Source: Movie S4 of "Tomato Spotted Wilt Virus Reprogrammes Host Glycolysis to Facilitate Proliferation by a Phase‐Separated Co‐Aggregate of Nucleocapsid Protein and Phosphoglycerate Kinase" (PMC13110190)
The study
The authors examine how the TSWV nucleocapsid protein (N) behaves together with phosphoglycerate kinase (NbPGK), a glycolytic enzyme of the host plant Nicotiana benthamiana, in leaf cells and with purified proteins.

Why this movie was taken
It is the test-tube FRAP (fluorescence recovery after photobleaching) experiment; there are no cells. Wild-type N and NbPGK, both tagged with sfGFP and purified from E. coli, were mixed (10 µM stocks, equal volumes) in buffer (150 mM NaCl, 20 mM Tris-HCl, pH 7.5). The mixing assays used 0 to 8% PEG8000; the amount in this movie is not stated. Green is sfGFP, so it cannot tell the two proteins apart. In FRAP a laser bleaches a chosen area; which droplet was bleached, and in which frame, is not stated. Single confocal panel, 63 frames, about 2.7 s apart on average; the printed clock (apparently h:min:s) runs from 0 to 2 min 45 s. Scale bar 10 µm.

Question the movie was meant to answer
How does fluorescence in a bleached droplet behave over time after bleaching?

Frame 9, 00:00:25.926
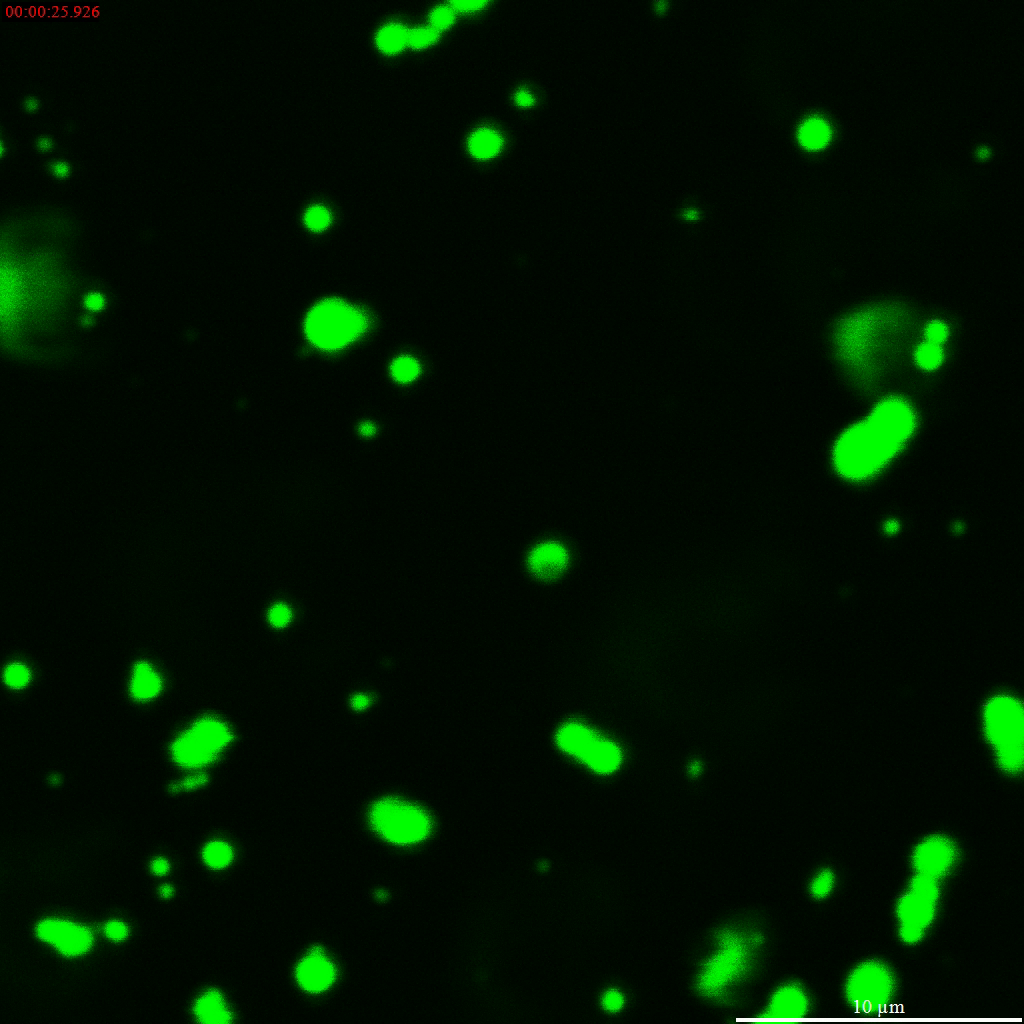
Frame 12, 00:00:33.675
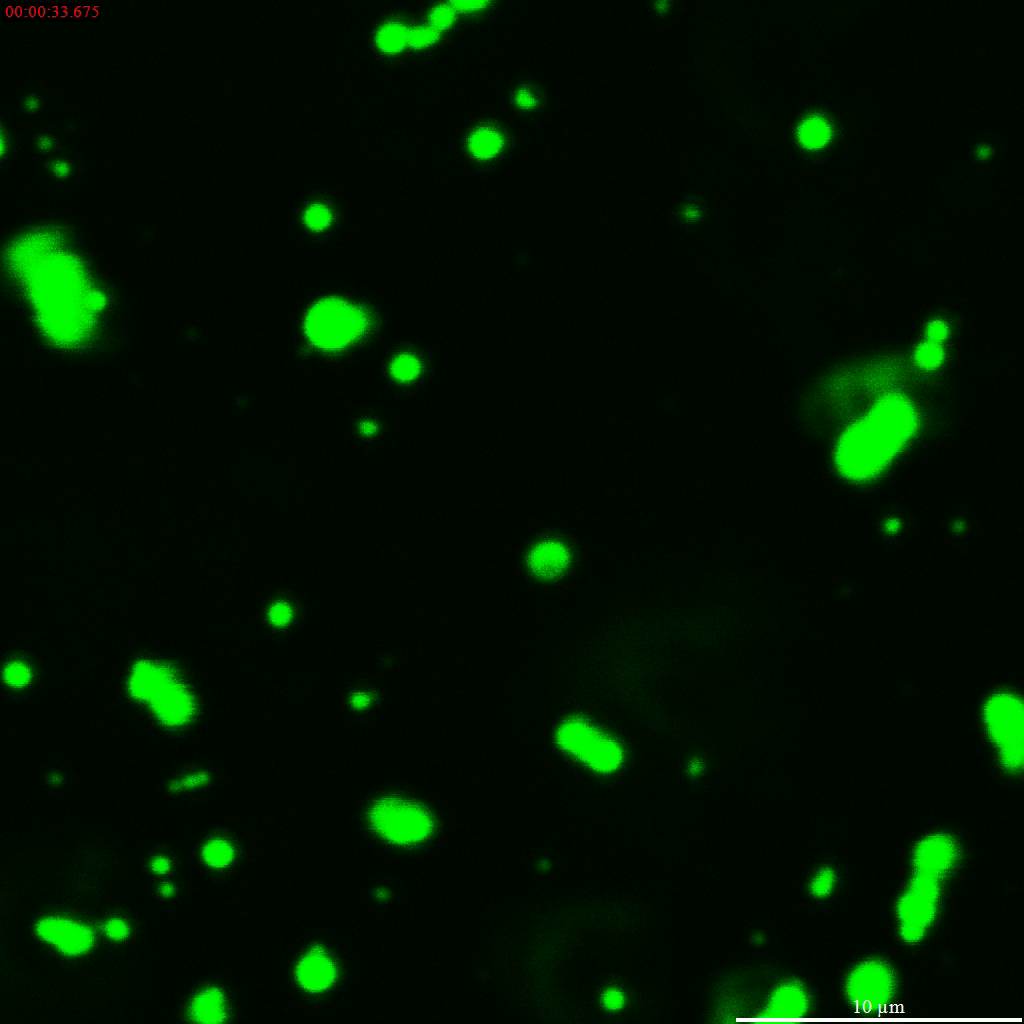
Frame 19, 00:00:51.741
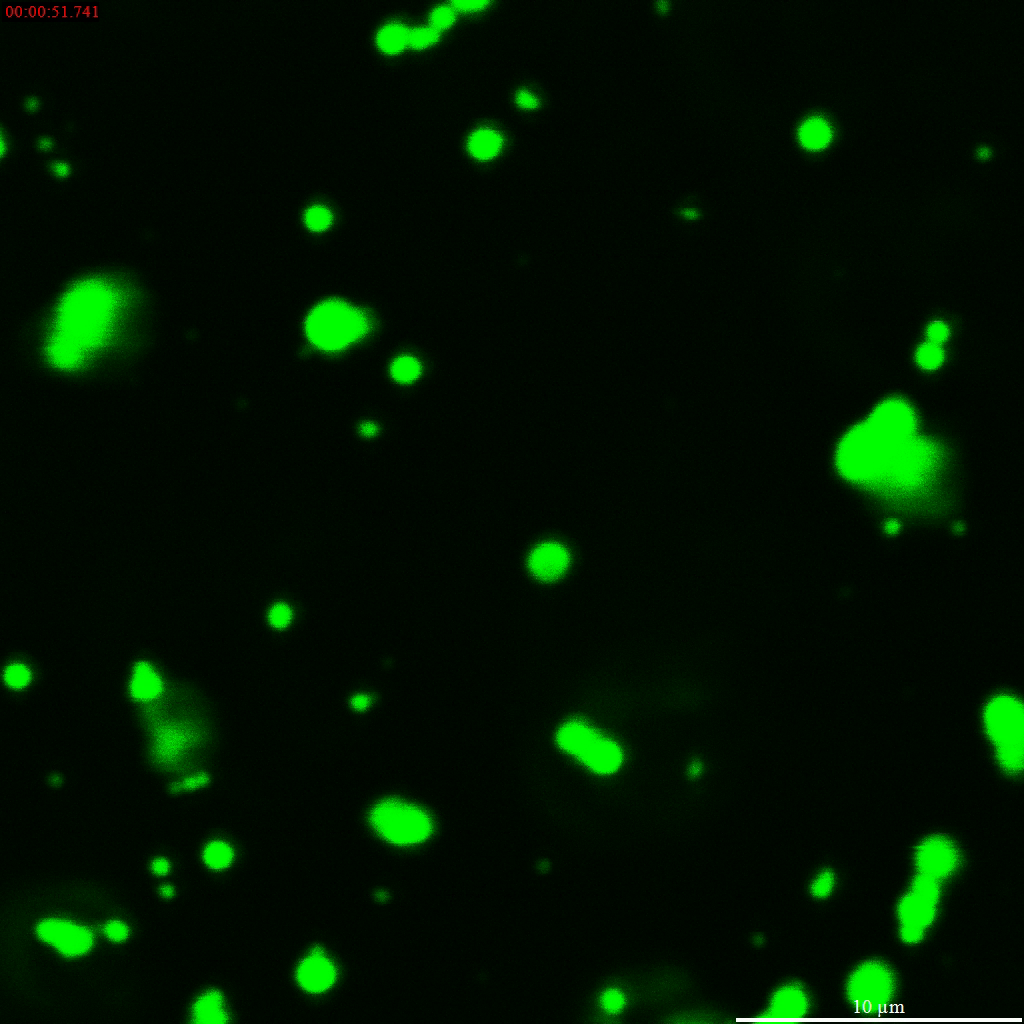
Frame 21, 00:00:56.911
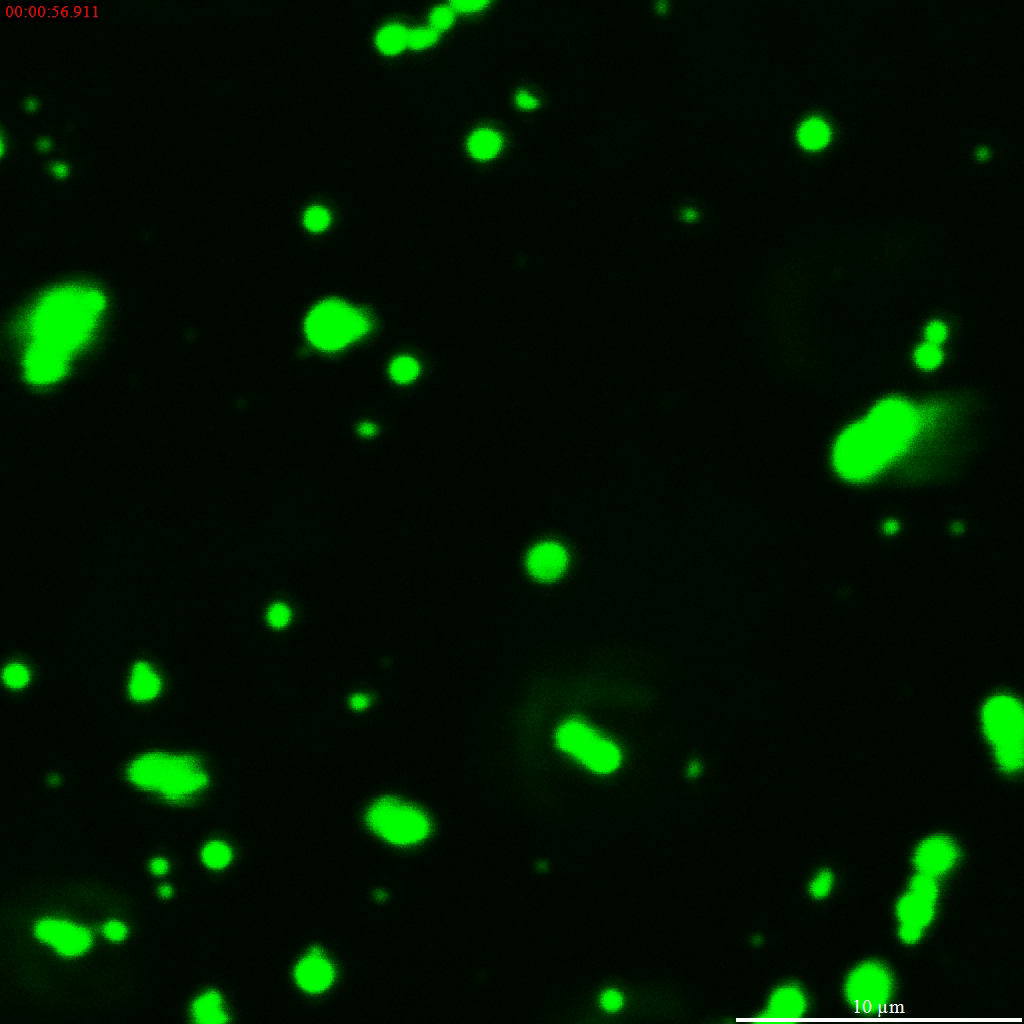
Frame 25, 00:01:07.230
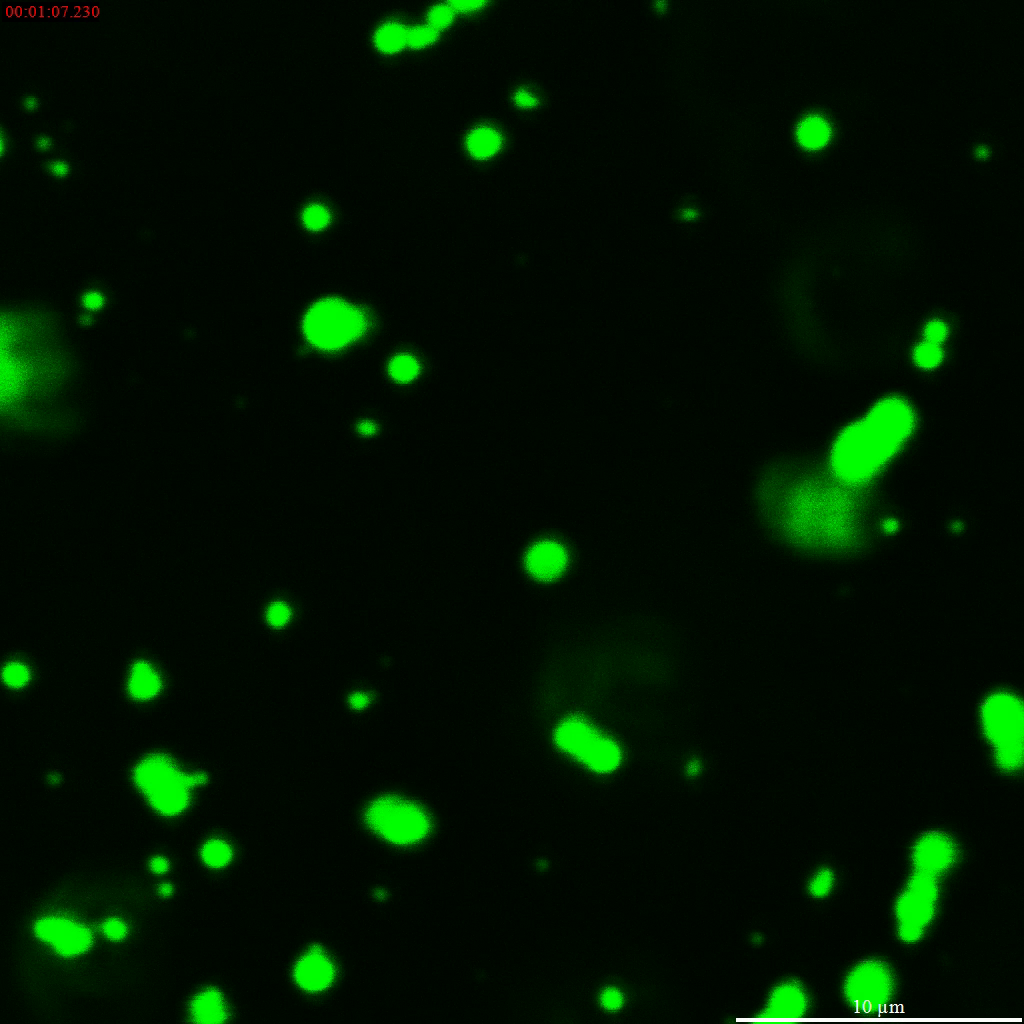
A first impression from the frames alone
Internal mixing within a minute, but no shape relaxation in 165 s: network elasticity may fit better than very low surface tension. Seen: the bleached droplet evens out between about 13 and 67 s, while two-lobed bodies keep their waists to the end. Inference: the earlier rough estimate of D, near 0.01 µm²/s, gives a Stokes-Einstein viscosity of a few Pa·s if the diffusing unit is a few nm in radius. For micrometre lobes, viscous fusion lasting longer than 165 s would then need a surface tension of only some 10^-8 N/m. At that tension the thermal length sqrt(kT/γ) is a few tenths of a micrometre, so single droplets should look visibly irregular. Most isolated droplets here look round and smooth. The viscous-liquid explanation is therefore strained. Possible alternatives are a slow elastic network (N is an RNA-binding coat protein that can oligomerise), ageing after the droplets rounded, or a mobile fraction moving through a more rigid scaffold. One tagged protein could be mobile while the other forms the scaffold. Caution: the lobed bodies were not bleached, and recovery of sfGFP itself or of out-of-plane signal could distort D.

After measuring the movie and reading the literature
Droplet glow returns while most paired droplets stay unmerged
In one test-tube movie of a virus coat protein mixed with a plant enzyme, the single bleached droplet regained much of its glow within about a minute while 5 of 7 unbleached elongated bodies lying inside the frame got no rounder (165 s for six of them, about 77 s for one), but the glow came back at least partly from outside the imaged slice, and the cause of the unchanged shapes was not tested.

The first reader contrasted a bleached droplet that evens out within a minute with lobed bodies that never round up, and suggested a slow elastic network. The tests that claim needs (bleaching a lobed body, separate colours for the two proteins, a z-stack, rheology) were not done by the authors and cannot be run on this movie. Elasticity is therefore untested.

What is seen is narrower than claimed. One droplet was bleached. Its lower half starts at 16% and its upper half at 74% of the earlier display value; the difference fades with a time constant near 37-41 s and is still visible at 67 s. If molecules simply spread from the bright half, that half should dim, the published mark of internal mixing. It does not. It brightens and whole-droplet signal doubles, so fluorescence entered the slice from solution or from droplet above and below. The display is clipped: the core returns to 0.99 while the whole droplet stops near 0.73, so the near-complete plateau in Figure 1k may be overstated if the raw data were clipped as well.

Of seven unbleached elongated bodies inside the frame, five did not get rounder (one followed only about 77 s, until a drifting body attached) and two did, by aspect ratio. The short pair kept its waist overall (neck-to-lobe ratio 0.75 at both ends) after a mid-movie rise to 0.85 that coincides with a focus swing. The one attachment measured kept its notch for about 75 s.

The tension argument was tested. Six of six isolated droplets are round to roughly 12-31 nm, and a synthetic control shows larger distortions would be detected. A Stokes-Einstein liquid too slow to round in 165 s should show 55-87 nm. The simplest viscous picture is strained. But a liquid about 3-60 times more viscous, or droplets held by the glass, also fits, and viscosity from FRAP is unreliable. Two bodies becoming rounder, and one in-cell joining that compacts, count against a fixed shape.

My best guess, about 50%, is sticky, gel-like or ageing condensates that still exchange protein. The source paper already reports in vitro exchange and calls the in-cell bodies gel-like, without discussing unrelaxed shapes in vitro. The nearest known work I opened shows mobile protein with arrested shape in RNA-scaffolded condensates; rabies P droplets in PEG go from rounding liquid to gel on ageing. What remains new is only another protein pair, in one field, with no repeat and no mechanism.

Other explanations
1. Very viscous liquid with slow coalescence, about 25%. For: 2 of 7 bodies became rounder; viscosities up to 100 Pa·s in vitro (FIB1) and 3000 Pa·s (nucleolus), tensions down to 0.04 µN/m (FoxA1), are tabulated. Against: the strict Stokes-Einstein version predicts rougher droplets than the 6 of 6 measured.
2. Adhesion or pinning to glass or to each other through PEG, about 20%. For: 7 reference droplets drift together with residual scatter mostly below 0.5 px, up to 0.93; drifting bodies arrive and stay. Against: pinning alone need not stop the free side of a neck filling. Can act together with the best explanation.
3. Two materials, round ones fluid and lobed ones solid, about 5%. For: no lobed body was bleached. Against: nothing measured.
For the recovery: exchange with solution, or refill from unbleached caps above and below; not separable in one section. Focus swings in references (up to about 16% for most, 20% in one) are too small to explain the doubling.

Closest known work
Nearest, opened: PMC7968931. FUS-TIS/RNA condensates touch, keep their shapes and grow into irregular networks while protein FRAP is fast; an RNA matrix prevents full fusion. Same: mobile protein with unrelaxed shape. Differs: there RNA is the identified skeleton and many contacts and FRAP in irregular bodies are shown. Left as new here: only a different protein pair, N plus NbPGK, with no RNA deliberately added, in one field and without mechanism.
PMC9758202 (opened): half-bleach test; internal mixing shows as a dip of the unbleached half. No dip here, but the bright half was partly bleached and clipped.
PMC9767369 (opened): rabies P droplets in 3-5% PEG8000 fuse and round, recover with half-time about 100 s when fresh, and gel after 3 h. Same assay; fresh droplets there do round.
PMC12289542 (opened): review with viscosity and tension values and limits of FRAP.
Not opened, search abstracts only: PMC13645380, PMC11424094, PMC11788481, PMC8514506, PMC4326804.

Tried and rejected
Internal mixing from the half-bleach: rejected as unproven, both halves rise. 'All lobed bodies keep their shape': narrowed to 5 of 7 interior bodies. Shrinkage versus incomplete recovery by level contours: ambiguous through clipping. Neck ratio of the right body at 240 is about 1 and does not resolve its shallow waist; at 128 it merged with neighbours, so its shape rests on images and axis lengths. The (820,398) body likewise shows no measurable waist (ratio about 1.0), only elongation. A check statistics and the crops in checks missed their targets; redone in checks. First automatic bleach location in S7 picked a moving body; replaced. Compression changes near frame 26, so late fine texture was not used.

